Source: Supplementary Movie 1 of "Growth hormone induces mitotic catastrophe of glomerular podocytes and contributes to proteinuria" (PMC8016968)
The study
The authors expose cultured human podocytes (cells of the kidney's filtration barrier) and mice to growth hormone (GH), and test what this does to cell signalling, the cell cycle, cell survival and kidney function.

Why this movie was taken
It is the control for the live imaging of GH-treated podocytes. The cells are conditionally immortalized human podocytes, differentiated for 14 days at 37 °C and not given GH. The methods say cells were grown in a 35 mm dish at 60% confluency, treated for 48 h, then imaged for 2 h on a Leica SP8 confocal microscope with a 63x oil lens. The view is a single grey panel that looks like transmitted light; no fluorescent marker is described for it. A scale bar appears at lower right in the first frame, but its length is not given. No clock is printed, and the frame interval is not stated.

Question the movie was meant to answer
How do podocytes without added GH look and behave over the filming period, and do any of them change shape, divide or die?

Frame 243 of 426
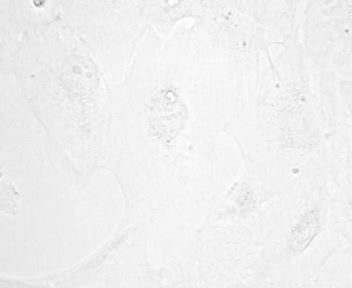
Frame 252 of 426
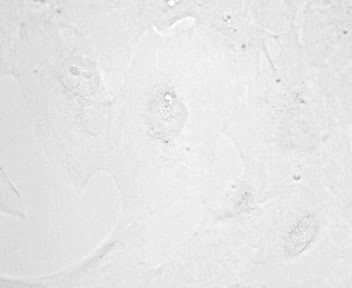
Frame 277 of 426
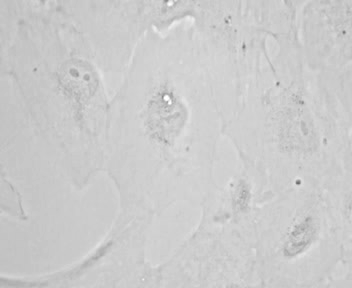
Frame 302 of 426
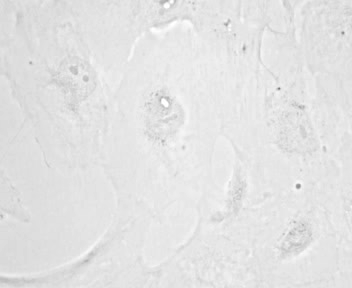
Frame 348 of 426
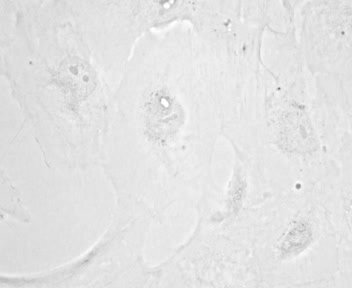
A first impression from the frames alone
Most cell bodies in the untreated control become more compact over the second half, suggesting a field-wide contraction. Seen: the large cell withdraws from the big gap, the compact cell thins from a polygon to a spindle, and the lower-right cell shortens. The central cell body becomes a smooth teardrop with a bright rim. The upper-right granular zone gains a definite rounded outline from about 302. Earlier notes treat these mostly as separate local events. Inference: such coincidence could mean a shared stimulus (light dose, temperature, CO2 or osmolarity drift), or tension passing between coupled neighbours. This matters because the movie is the no-GH baseline: a similar drawing-in of treated cells could not be credited to GH without quantification. Focus and contrast changes add uncertainty, but frame 402 has good contrast and still shows compact bodies.

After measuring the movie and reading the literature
Three untreated kidney cells draw in, separately
In the one no-hormone control field, three of five grainy cell bodies clearly become smaller, at different points in the movie and without a measurable shrinking of the cell layer, so a single shared contraction is not supported and its cause cannot be tested here.

The decisive tests for a shared contraction cannot be run here: there are no timestamps, no second untreated movie and no unimaged field. What can be tested does not support it.

The first reader saw most cell bodies in the untreated podocyte control become compact in the second half. Of five granular bodies, three end smaller with support beyond eye tracing. The lower-right body falls to 0.65 of its traced area and the compact body to 0.20; both losses exceed what blurring and fading an early still produces. The central body falls to 0.75; its automatic loss could be blur, but points tracked inside it converge by 22%. The upper-right body falls to 0.78 by eye, but blur alone gives a larger automatic loss and its interior points hardly converge, so it is unresolved. The large cell's margin withdraws from the gap, yet its granular body ends at 1.17.

The clock is poor. The 426 frames are 16 pictures, one shown twice, and the first five are near-copies before a jump. "Second half" means late in playback. For the three clear cells, half of the loss is reached at stills 227, 277 and 302, and the compact cell was already smaller at 177. The steps are few and of unknown length, so near-simultaneous change is not excluded.

The sheet shows no measurable contraction. Tracked landmarks give +3.6% areal strain with a block-bootstrap interval from -1.3 to +10.2%; an imposed -9.75% is recovered as -10.6%. One gap widens to 1.49 and another narrows to 0.29. Centre-to-centre distances go both ways, though the pentagon of those centres shrinks to 0.84, which counts against me.

My best reading is separate local reshaping in a motile, sub-confluent culture. That is inference: granular zones are not whole cells, and no cause was tested. Light stress stays possible but unproven; in fibroblasts fluorescence light reduced spread area, while DIC-only controls showed no visible change.

The two GH movies cannot serve as replicates. In the text passages, Figs 3 and 4, and Supplementary Figs 1, 4 and 5 that I viewed, the authors do not measure control cell shape. Slight movements of untreated cultured rat podocytes are already reported. What remains is a small caution: some control podocytes reshape strongly, and the movie has far fewer time points than its frame count suggests.

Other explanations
1. Shared stress from imaging (light, temperature, CO2, osmolarity) with cell-specific delays: about 10%. For: three bodies change the same way; fluorescence light can reduce fibroblast spread area within 30 min (PMC4686977). Against: large-cell body ends no smaller, sheet strain is not negative, no blebbing seen, and DIC-only controls in that paper showed no visible change. No unexposed field, so untested.
2. Tension between coupled neighbours: about 5%. For: the large gap opens while neighbours move. Against: too few cells and no time base; the half-loss order does not follow distance simply. Untested.
3. Focus or display artefact as the main cause: about 15%, raised after the blur control. For: blur and contrast loss alone give the automatic area loss seen in the central and upper-right cells. Against: interior points converge in the central and lower-right cells, the compact cell's loss exceeds the blur effect, and particle size is stable. For the upper-right cell alone I cannot separate it from a real change.
4. Early cell death: unlikely. No blebbing like that in the GH apoptosis movie.

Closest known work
Nearest: PMC8526483 (passages opened), time-lapse of rat podocytes. Same: untreated cultured podocytes show slight movements inside cell bodies and repeatedly form and lose peripheral branches. Differs: interdigitating rat cells, about 2 days. Left as new: only the size of the change in 3 cells of one human control field.
PMC4686977 (passages opened): fluorescence light relaxes fibroblast contractility at once and spread area falls about 30 min later. Same: smaller cells attributable to imaging are possible. Differs: fibroblasts, fluorescence light, DIC-only controls unchanged.
PMC12738901 and PMC8718804, passages opened: label-free or motility readouts of phototoxicity with unexposed controls; method relevance only.
PMC4001011 (not opened, search abstract only): TGF-beta1-treated human podocytes; no test of this point.

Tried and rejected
First automatic segmentation had misplaced regions for the lower cells; replaced, then found blur-sensitive. The point bootstrap of landmark strain (0.003 to 0.074) treated overlapping patches as independent; the block bootstrap replaces it and spans zero. My earlier statement that the landmark method under-reads was wrong: on matched points it recovers -10.6% for an imposed -9.75%. The pentagon of centres (0.84) goes against my reading; its shape is concave, and I weigh pairwise distances more, but both use the same eye-read centres, so neither is strong. Automatic areas in the GH movies failed through merging and edge contact.

